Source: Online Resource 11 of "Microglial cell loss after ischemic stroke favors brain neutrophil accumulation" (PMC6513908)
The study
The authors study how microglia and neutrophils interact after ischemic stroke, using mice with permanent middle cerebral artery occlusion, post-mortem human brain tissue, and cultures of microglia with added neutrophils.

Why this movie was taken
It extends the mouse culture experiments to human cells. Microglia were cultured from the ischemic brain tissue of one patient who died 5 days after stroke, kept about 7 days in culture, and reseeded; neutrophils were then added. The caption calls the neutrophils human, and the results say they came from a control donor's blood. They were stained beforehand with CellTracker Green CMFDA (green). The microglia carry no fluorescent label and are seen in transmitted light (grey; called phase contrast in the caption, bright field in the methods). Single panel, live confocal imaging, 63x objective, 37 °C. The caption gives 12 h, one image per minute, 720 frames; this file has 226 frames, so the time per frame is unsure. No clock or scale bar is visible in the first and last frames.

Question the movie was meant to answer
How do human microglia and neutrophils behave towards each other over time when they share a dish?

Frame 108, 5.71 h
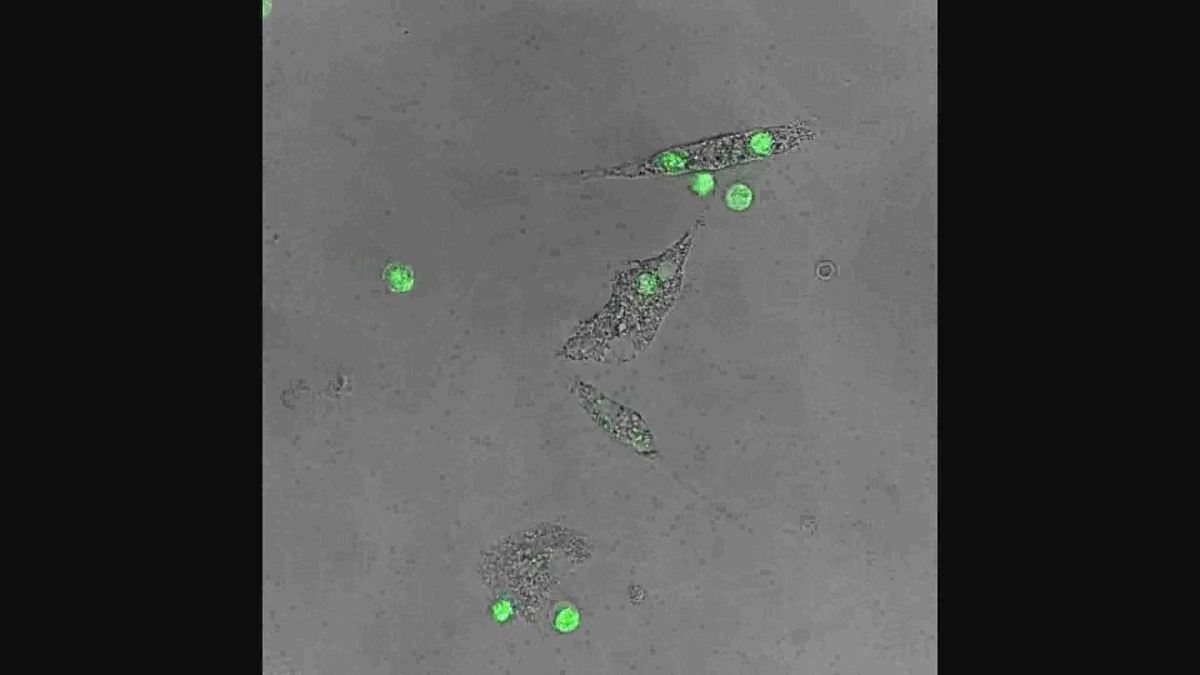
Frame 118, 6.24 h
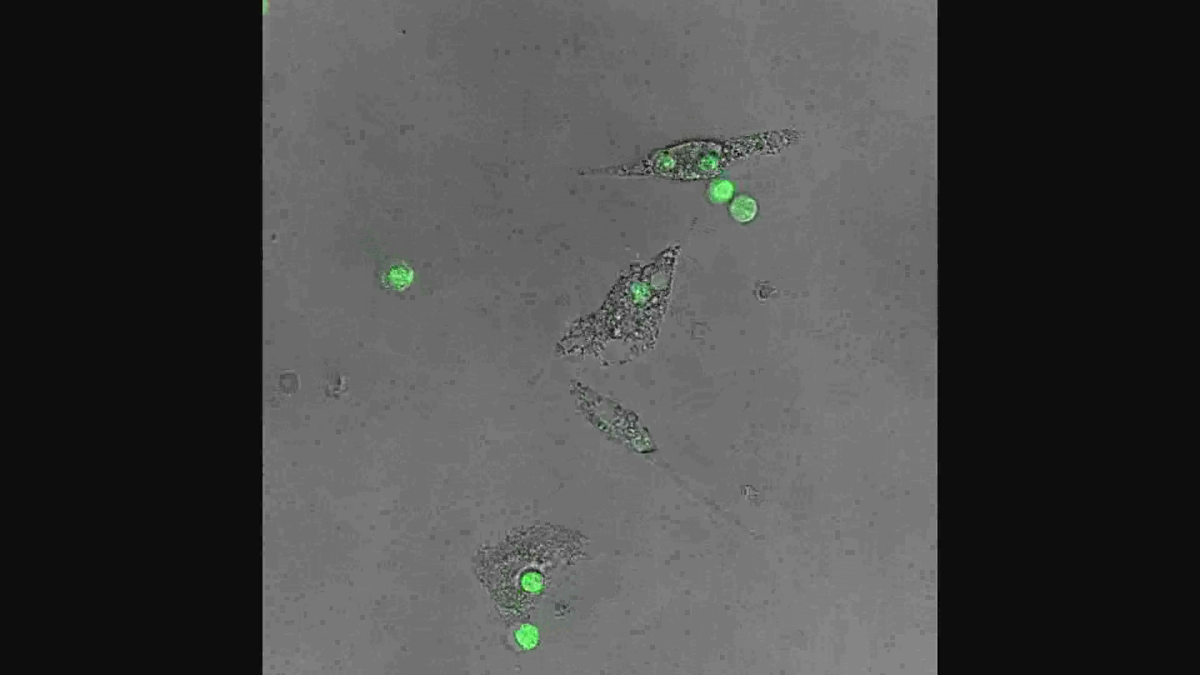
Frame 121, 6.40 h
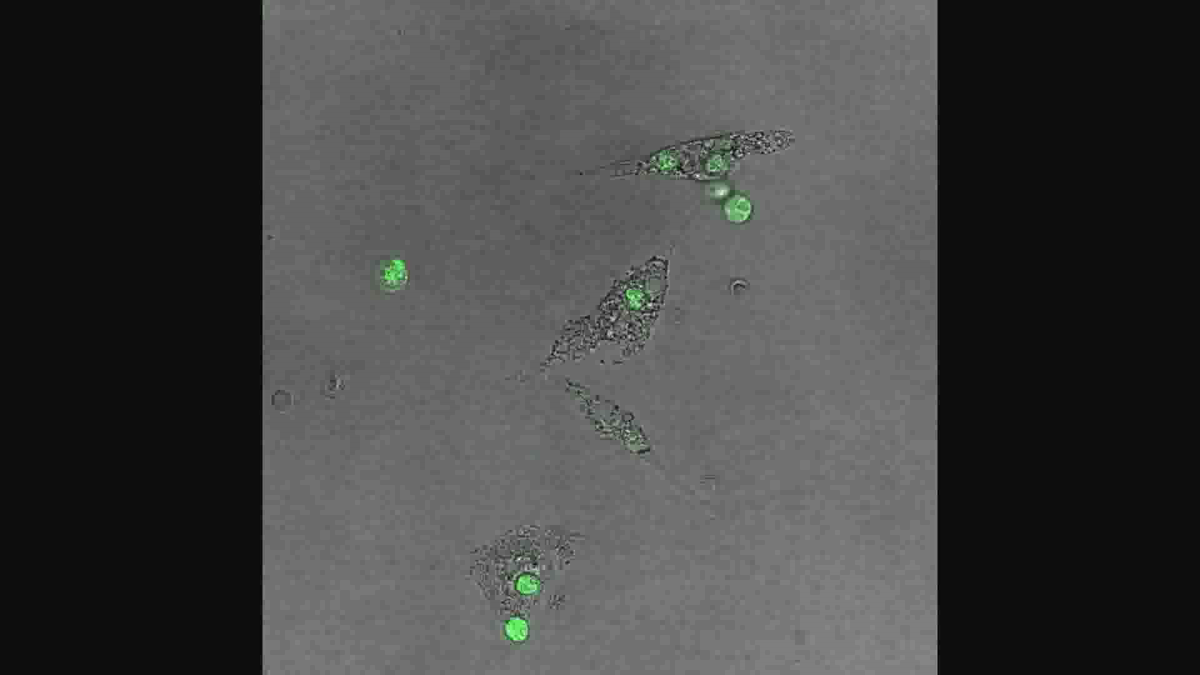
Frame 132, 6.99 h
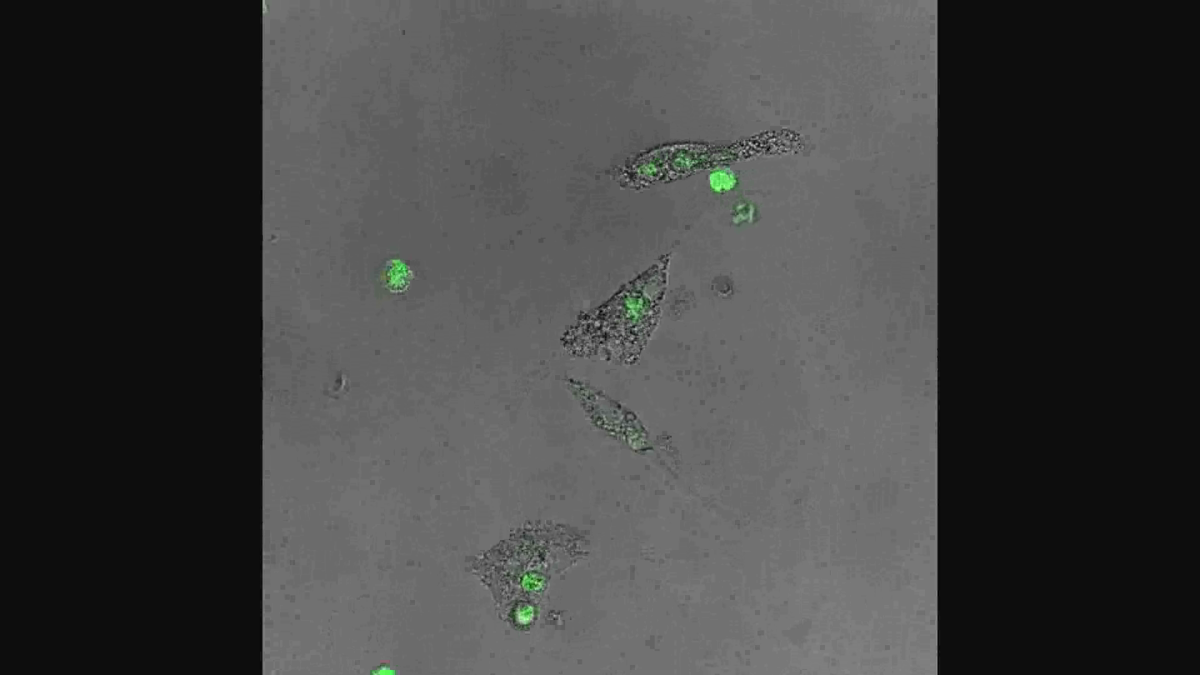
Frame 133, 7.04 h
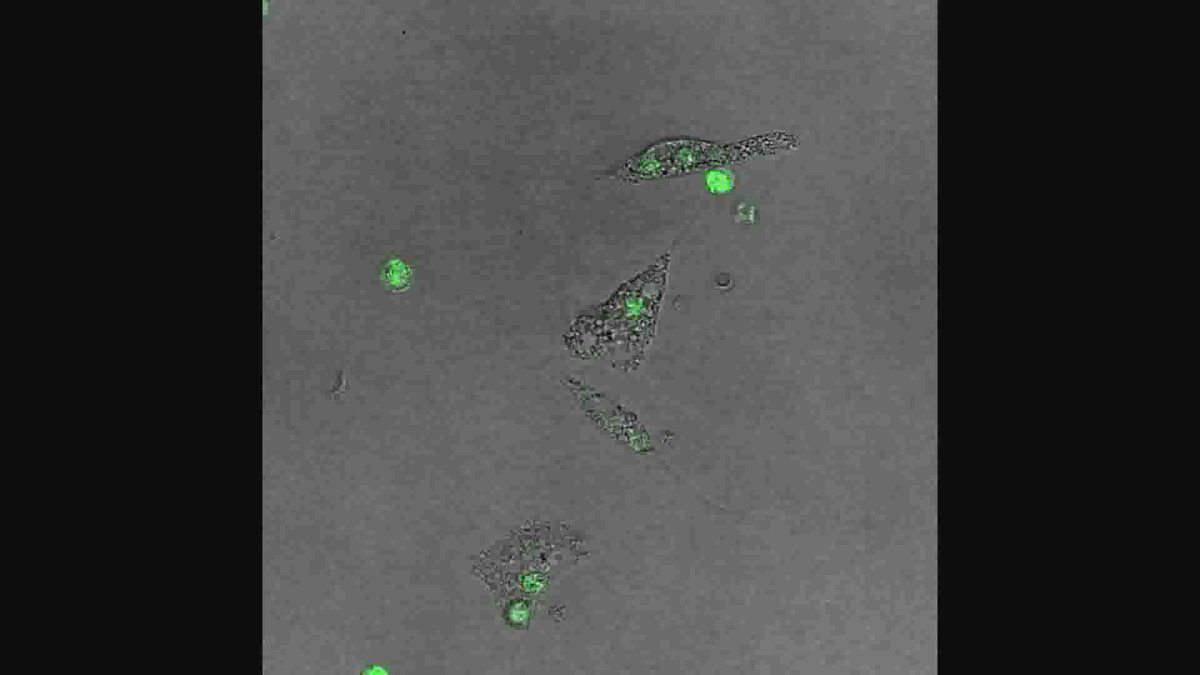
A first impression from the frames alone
A neutrophil becomes patchy abruptly after microglial probing nearby, stays anchored, then shifts onto a microglia. SEEN: The central microglia's fine tip reaches the neutrophil pair near 5.6 h and a strand still points there at 6.24 h. One of the pair changes from round and smooth to patchy between 6.61 and 6.72 h. It then stays nearly in place for about three hours despite the common drift, and shifts onto the uppermost microglia around 10.1-10.2 h. INFERENCE: Possible causes are lytic death, trap release with anchoring strands, or microglial nibbling or killing without enclosure. The sudden late shift fits an invisible tether being reeled in. The order of events does not prove that probing caused the change.

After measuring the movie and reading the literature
A neutrophil bursts; its remnant reaches a microglia
One rounded neutrophil swells slightly, breaks down within about a minute with no microglia visibly touching it at that time, and about an hour later its remnant appears stuck to a neighbouring microglia.

What decides cause here cannot be tested: the movie has no DNA dye, no membrane-impermeant dye, no microglial label and no neutrophil-only control, and the other movies lack transmitted light. Everything below concerns one neutrophil.

SEEN. Between frames 126 and 127 a round neutrophil below the uppermost microglia permanently loses its phase rim and at least half its green signal, leaving a patchy remnant. The step is not at a keyframe and other green cells barely change then. A neighbour does show a 42% dip at frame 93, but it recovers, so dimming alone is not proof; permanence and loss of the rim are. Lysis is the best reading, but inferred.

The central microglia's strand does approach earlier. At its closest, frame 107, its detectable end is about 6 um from the cell's rim, and it has withdrawn to about 20 um from the rim before the burst. The cell's rim had begun to widen before the strand appeared, whereas the one other neutrophil with a clean rim did not widen. Against this, the fastest widening, a fall in green and a displacement towards the tip coincide with the strand period, so an effect of the tip is unlikely but not excluded. Earlier contact with the uppermost microglia is another possible cause. One isolated neutrophil also became patchy without contact, but gradually.

The remnant then stays almost still. This needs no special tether, because the isolated neutrophil is equally still and there is no field-wide drift. It creeps towards the uppermost microglia and, at frames 190-191, vanishes as an object appears about 35 px away on that cell's edge, where it remains. Other tracked free cells moved at most about 21 px in a frame. Pulling is plausible, but no process is seen, so detachment and capture is nearly as likely.

The supplied time axis is about threefold too long. Three stamped panels of Fig. 6g match frames near 56, 104 and 154, giving about one minute per frame and an end near 3 h 46 min. The rest period is about one hour.

The paper reports phagocytosis; Fig. 6g panel 3 shows the remnant without comment. Rounding and rupture of neutrophils, microglial uptake of neutrophils and phagocytes drawing in debris are known. What is left is one modest example of a known kind, and the claim that probing triggered it is not supported.

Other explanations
NET release as the lytic route (0.3, a subtype of lysis): rounding then rupture fits published phases, but no DNA signal. 
Injury by the central tip (0.15): for, strand within ~6 um of the rim 20 frames earlier, and faster swelling and displacement towards the tip then; against, texture and first swelling came earlier, no visible contact, strand withdrawn at the burst. 
Delayed effect of earlier contact with the uppermost microglia (0.2): for, the cell touched its tip at ~frames 18-30 and was near it at ~46-58, with a small body between them at ~88-98; against, several other neutrophils in contact were engulfed without visible bursting. 
Focus or codec (0.05): another cell shows a reversible 42% dip, but here the change is permanent, the rim is lost and neighbours are sharp. 
Late shift by detachment and chance capture (0.4): no tether visible and loose objects move up to ~21 px per frame. 
Dragging by the bright neutrophil (0.05): it had already moved left by frames 181-193.

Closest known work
Nearest opened: PMC6513908 (source; passages and Fig. 6): same cells, phagocytosis reported, remnant visible but undescribed. PMC6138659 (passages opened): human neutrophils round, swell and rupture in NETosis; stimulated, DNA-stained, no phagocytes. PMC5854356 (passages opened): microglia extend processes to neutrophils and take them up in mouse stroke; the passages read describe no burst. PMC7262594 (passages opened): fly macrophages draw in debris with filopods, which are visible there. PMC6994697 and PMC13574648: abstracts only, not opened. Left as new: one unlabelled example of a lysed human neutrophil remnant joining a human microglia about an hour later.

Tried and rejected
Tether search in averaged frames: none to the remnant, while the central microglia's strand is detected in the same display. Swelling control: usable rim in 1 other free neutrophil (no swelling); the isolated, lower and right-hand cells gave rim SD of about 0.6-4.5 px and are uninformative; two lower tracks merged. Texture rejected as a specific sign of dying. Tracking fails at about frames 160-168; the track of the drifting dead cell was unreliable. Lower microglia rejected as drift reference. Isolated cell's 28% drop at frame 158 adjoins keyframe 157. A check failed for memory. Strand mask merges with cells at frame 107 at the lower threshold.

